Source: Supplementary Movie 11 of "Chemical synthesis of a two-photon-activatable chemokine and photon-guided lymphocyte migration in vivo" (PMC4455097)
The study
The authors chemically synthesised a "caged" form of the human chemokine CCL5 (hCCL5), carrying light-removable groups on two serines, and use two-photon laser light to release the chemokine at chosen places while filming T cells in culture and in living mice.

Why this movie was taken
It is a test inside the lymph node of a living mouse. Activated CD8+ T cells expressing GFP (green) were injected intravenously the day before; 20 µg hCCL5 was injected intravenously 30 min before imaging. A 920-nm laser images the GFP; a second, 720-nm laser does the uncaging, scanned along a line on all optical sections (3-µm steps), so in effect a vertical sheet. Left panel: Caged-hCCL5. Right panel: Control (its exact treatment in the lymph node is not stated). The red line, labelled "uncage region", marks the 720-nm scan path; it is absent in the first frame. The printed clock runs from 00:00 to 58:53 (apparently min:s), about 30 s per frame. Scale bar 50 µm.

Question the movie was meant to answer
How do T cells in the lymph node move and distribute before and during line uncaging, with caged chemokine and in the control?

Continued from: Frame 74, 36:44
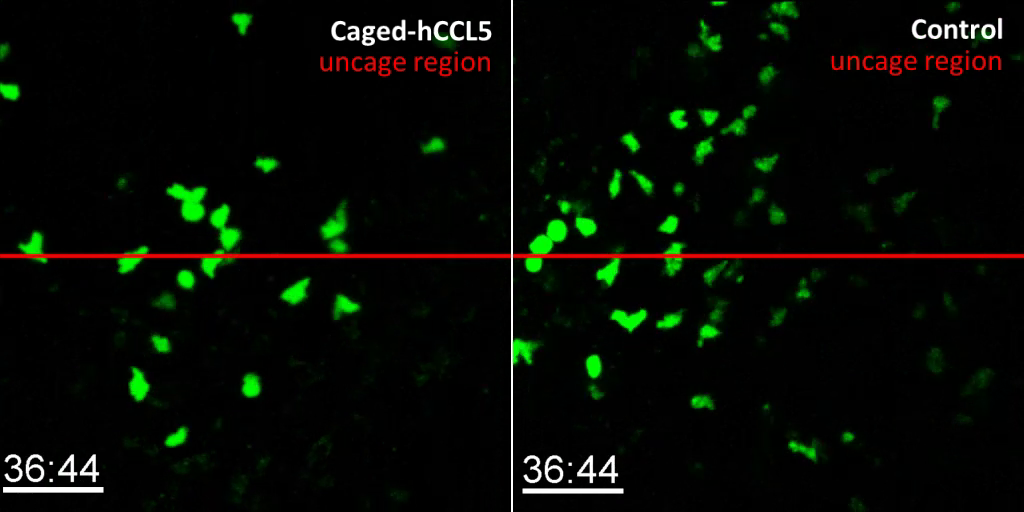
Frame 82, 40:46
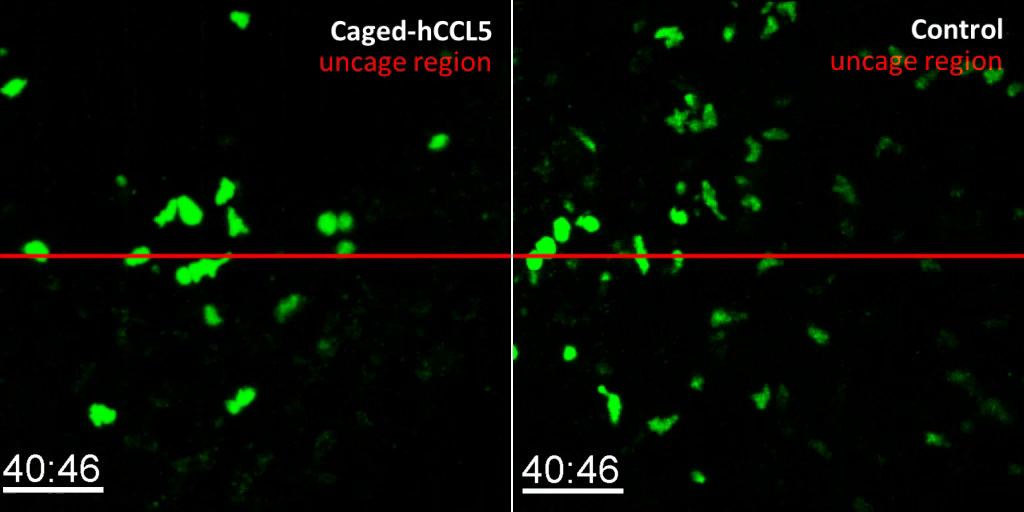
The T cells in the caged-chemokine node show that the gathering at the sheet is dynamic: cells meet, break up and sometimes turn back. The three queued cells draw into one lobed clump beside the line by 38:15, then stretch across it and separate after 39:15. Two move farther from the line, while one drops about 15 µm below it, trailing a thin tail, and touches the smooth round cell. Turning back could reflect CCR5 re-orienting a cell that has overshot freed CCL5, but contact or local stroma could do the same. Three rounded cells still sit together farther along the sheet.

Attraction remains short-ranged at best. One of the cells already retreating below moves away by about 25 µm more and rounds up, while a crawler travels over 30 µm to merge in outline with the two daughters. These had looked unequal at 38:15, one dim beside one bright, as expected of sisters lying at different depths.

A control cell also travels steadily about 33 µm to lie across its line, beside the persistent round cluster.

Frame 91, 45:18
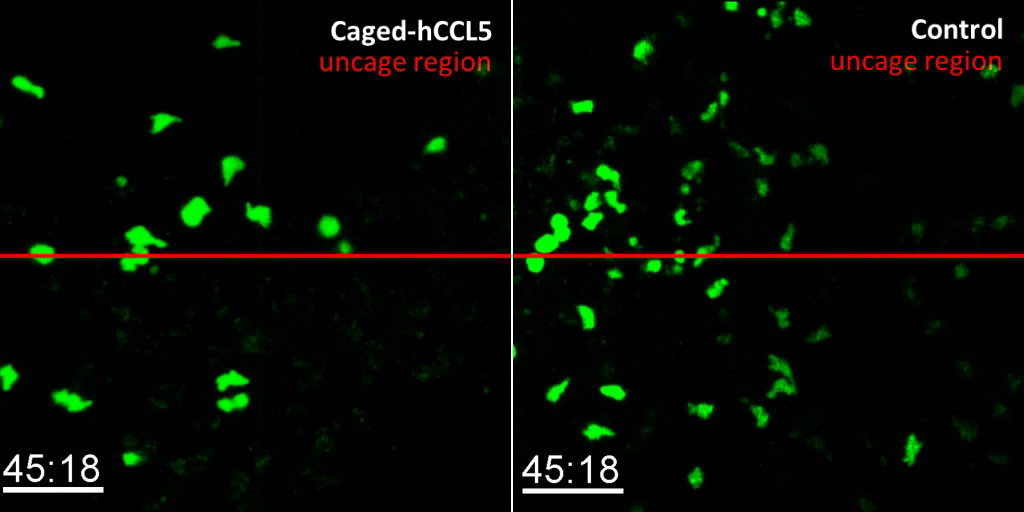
The T cells around the sheet in the caged-chemokine node become fewer even as some regroup on one short stretch of it: cells within 30 µm of the line fall from about 11 to 7. The crawler that had dropped below the line works back and slides roughly 30 µm along it toward a resident cell. The smooth round cell it was touching shifts about 5 µm with it, then loses its separate outline by 43:17. A second crawler, already beyond the line, reverses and merges with them by 43:47. By 45:18 the clump covers about 40% less area, so cells have probably slipped over one another or out of depth. Return by overshooting cells fits CCR5 re-orienting actin toward freed CCL5, though cell contact or a stromal junction could also gather them.

Any pull remains local. Two cells beyond the line meet and part, another travels about 25 µm mostly parallel to it, and one below retreats slightly and fades, probably into depth. The crawler farther down separates from the two daughters, now plainly two small, similar round cells, still together 18 min after dividing.

In the control node, the cell on the line moves off by over 25 µm into a new group, while the round cluster persists.

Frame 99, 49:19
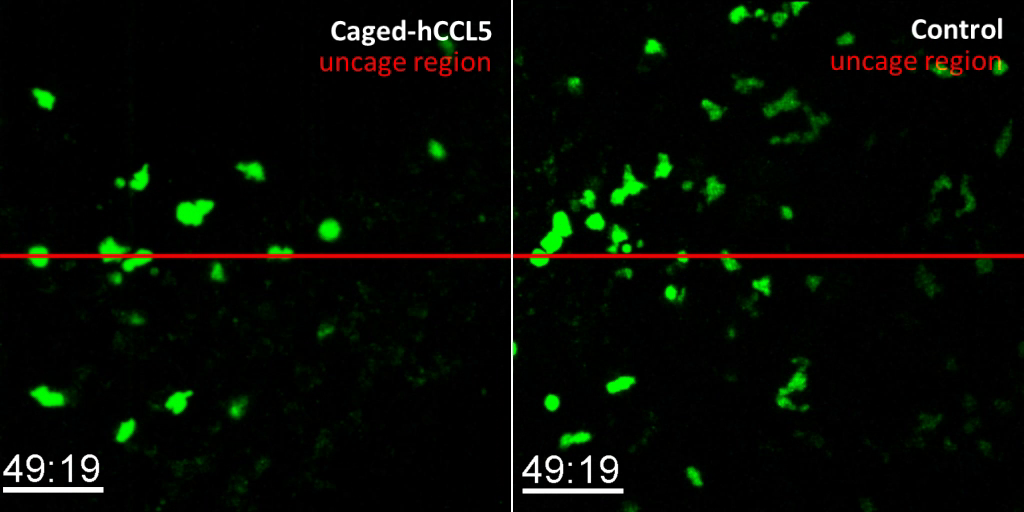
The T cells near the sheet in the caged-chemokine node are still few, about seven within 30 µm, but one clear new approach comes from beyond it. This cell hesitates, lobed, until 46:48, then forms a narrow front, travels about 22 µm and by 49:19 lies along the line. Another turns toward the sheet and advances about 30 µm, but remains nearly 40 µm short. CCR5 could be biasing new fronts toward freed CCL5, as could local stroma.

The resident pair on the line flattens together by 48:49, then slides apart without leaving, which favours local scanning or contact over crawling arrest. Dim cells appearing just below probably rise from depth, so they cannot count as recruits.

Below, the crawler that left the two daughters travels about 30 µm, mostly parallel to the sheet. The daughters dim into one blurred body by 49:19, probably sinking out of the imaged depth, after some 23 min side by side without either crawling away. Two other cells meet there instead of approaching.

In the control, the round cluster beside the line still persists, while a cell on the line moves roughly 15 µm away.

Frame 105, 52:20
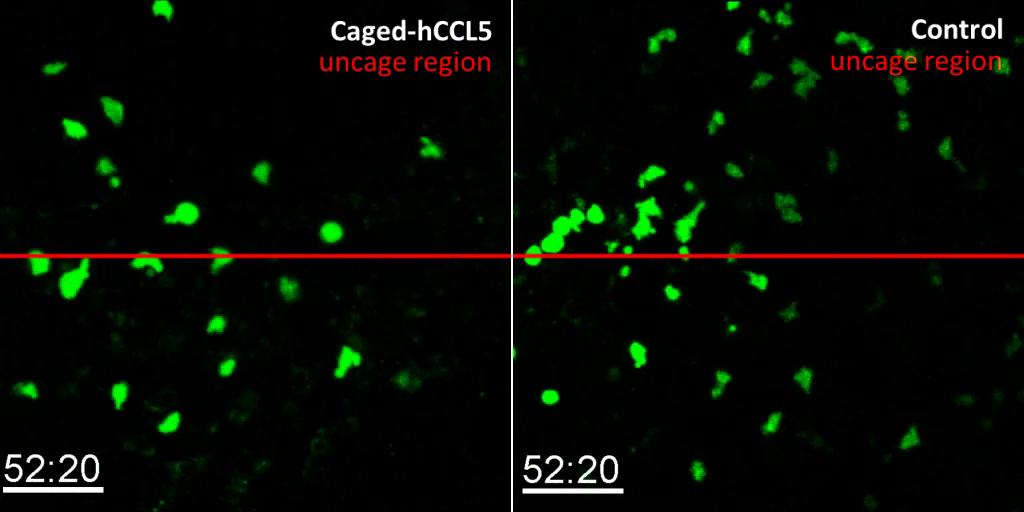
The T cells gathered at the sheet in the caged-chemokine node partly disperse, showing again that they can leave it while uncaging continues. The recent arrival crosses from 50:20, ends about 16 µm on the other side and dims. One of the resident pair slides off by roughly 24 µm, its rear still touching the line, while its partner stays there, arched. Another cell first drifts away, then reverses after 50:20 and climbs about 11 µm to the line. CCR5 sensing of freed CCL5 might recall such cells, but random turning would give the same mix.

The two cells about 40 µm beyond the line come no closer. Below it, a faint body resolves into two compact cells about 20 µm apart, probably surfacing from depth, while a brightening crawler moves away from the sheet.

A lobe sweeps around a round cell beyond the line, perhaps a neighbour crawling over it.

The control's round cluster persists as a chain, and a crawler approaches that line by about 20 µm, so approach still needs no freed CCL5.

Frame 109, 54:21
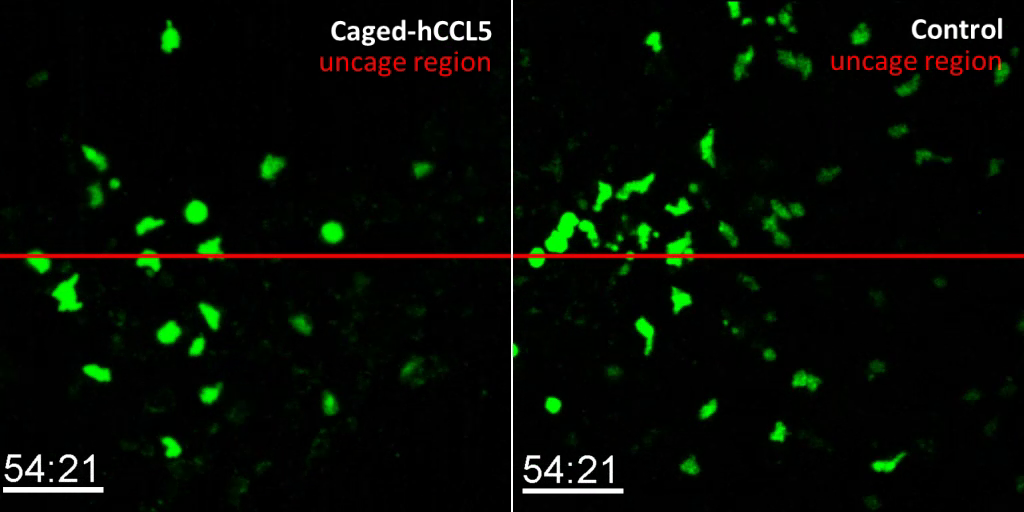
The T cells near the sheet in the caged-chemokine node stay mixed rather than regathering. The lobe beside the round cell beyond the line pulls free by 53:21 as a separate crawler, now about 15 µm from the line, so it was a neighbour slipping past an arrested cell. The arched resident stays, while the cell beside it shifts across the line by 54:21. Two others approach from beyond by about 15 µm each, but remain roughly 30 and 50 µm away.

Below the line, movement is mostly outward: two crawlers retreat about 20 µm or more, and one of the two compact cells moves away by about 15 µm while the other edges closer. Two bodies brighten nearby, probably from depth, so they are not recruits. If CCR5 senses freed CCL5, it does not override local cues here.

In the control, a round cell at the edge of the persistent cluster apparently elongates and leaves, while another cell moves nearly 15 µm onto its line, again without needing freed CCL5.

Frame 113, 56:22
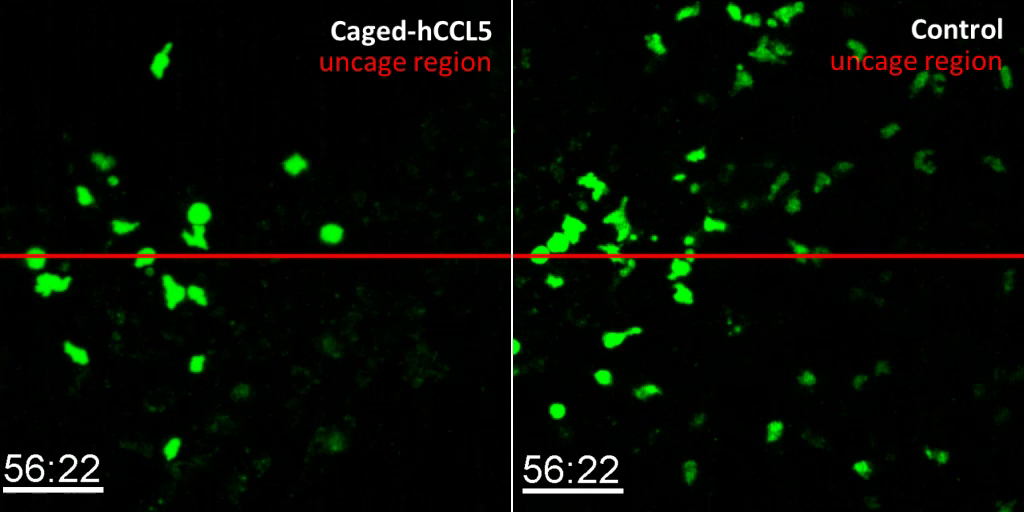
The T cells below the sheet in the caged-chemokine node turn back toward it, partly reversing the outward movement just noted. A compact cell stays rounded until 54:51, elongates by 55:22, then climbs to end about 17 µm from the line; its neighbour creeps 10–12 µm the same way and they touch at 56:22. Renewed actin polarity evidently ended the pause. Freed CCL5 acting through CCR5 could have set the direction, but so could shared stroma or the neighbour.

On the line, the arched resident stays. The cell beside it leaves and extends a narrow process to the arrested round cell just beyond, so contact or local cues can draw cells off the sheet. Other headings remain mixed: the crawler that slipped free earlier moves parallel to the line, one cell below backs off about 8 µm, and another retreats and fades, as does a stationary neighbour, probably into depth.

In the control, the round chain persists and a dim cell stretches onto its line, so approach still does not identify a CCL5 response.

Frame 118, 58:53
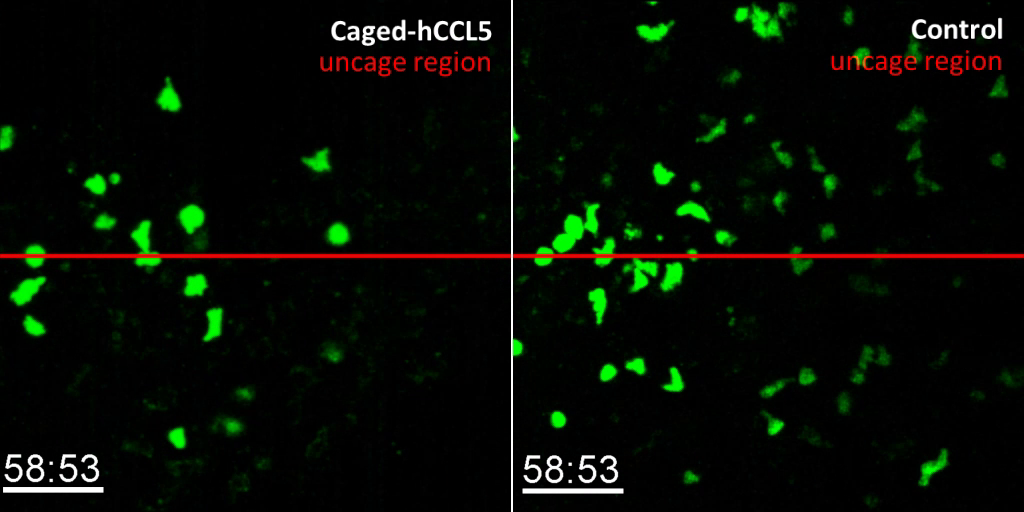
The T cells in the caged-chemokine node end the movie with renewed approach from below, again at the stretch of sheet where they repeatedly gathered. The crawler that had just left its pause stretches toward the resident and overlaps it on the line from 57:22. By 58:53 one cell has emerged just beyond while the other lies along the line; they may have slipped past one another or exchanged places. The crawler's former neighbour barely moves, but another cell climbs about 20 µm behind them. Freed CCL5 could bias such fronts through CCR5, though contact and shared stroma remain alternatives.

The cell touching the round one disappears behind it, and a dim patch emerges beside it, probably the same cell going deeper. Another crawler runs about 25 µm, mostly parallel to the sheet.

In the control, a cell also climbs nearly 20 µm toward the line, others gather beneath it and the round chain persists. By eye, this pair of nodes supports at most a weak, local bias with constant turnover; track statistics are needed to establish attraction.

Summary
Activated CD8+ T cells crawl through the node by repeatedly forming an actin-driven front and retracting a rear, probably guided by unlabelled stroma and dendritic cells. Before uncaging (00:00–09:33), both populations moved with mixed headings at up to roughly 10 µm/min, turned, met briefly and sometimes paused as round cells. Uncaging began at 10:04 and should have freed CCL5 for CCR5 to sense, although neither molecule is visible. Cells kept their individual paths until about 13:35. From 18:37 some caged-node cells advanced toward one stretch of the line, forming a stream by 25:40 and a group astride it by 29:11–32:12. Membership then turned over: cells crossed, left or turned back, and by 45:18 the gathering had shrunk to a small clump, with a partial return by 56:22–58:53. One round caged-node cell divided at 23:39–25:40. Control cells also approached and crossed their line, and a round cluster, begun around a cell present in baseline, persisted beside it. Any released-chemokine effect therefore looks like a weak, local bias, with no general recruitment or trapping.

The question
This movie answers the question partly. Before uncaging, T cells in both nodes were scattered and moved in many directions (00:00–09:33). In the caged node, cells within 30 µm of the line numbered about 7 in baseline, 11–13 at 27:00–42:00 and 7 again by 45:18; within 35 µm of the favoured stretch they went from about 1–2 to 7, then 2, then 5 near 56:00. The control showed no such rise across its whole line, dipping from about 11 to 8 and recovering. That fits attraction to freed CCL5. However, the caged rise was as large around imaginary lines about 30 µm below the real one, so it is not focused on the sheet, and average velocity toward the line was never clearly different from zero. Some cells entered from depth, and control cells clustered too. In the authors' other movies the effect is plainer: cells pile up on an uncaging line in culture, and cells near an uncaged circle in a lymph node rise from about 2 to 6 while its control falls. Here there is one node per condition, cell densities differ about threefold, and the control treatment is unstated, so the cause is not established; three-dimensional tracks from several mice are needed.

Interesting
A round caged-node cell, nearly still from 00:00, furrowed and split into two equal daughters at 23:39–25:40, with combined GFP unchanged. The division is very certain. The daughters stayed together for about 23 min without crawling away, so division is one cause of arrest unrelated to CCL5. Other rounded pauses were brief and reversible: a control cell left one from 09:03, and a caged-node cell around 54:51–55:22. Their cause is unknown; a cell-cycle reporter, a calcium reporter and labelled dendritic cells could separate the possibilities.

Several caged-node cells followed one another to the same stretch of the sheet (23:09–34:13), then crossed or turned back. This could reflect a stromal strand, or freed CCL5 with a shallow gradient or CCR5 desensitisation. The shared path is moderately certain; its explanation is speculative. Labelled stroma, a shifted line and CCR5-deficient cells would separate these.

Round cells clustered beside the control line to the end. One lay on its path from 00:00, three or four were there by 13:35, about six at 34:13 and a chain of three or four at 58:53. Persistence is clear, although individual identities are less certain. The first cell's arrest preceded the 720-nm light, so light injury cannot explain it, though it could affect later arrivals; cell adhesion or a local antigen-presenting niche is possible. Blocking LFA-1, labelling dendritic cells, and comparing 720-nm exposure with none, using a viability marker, would test these.

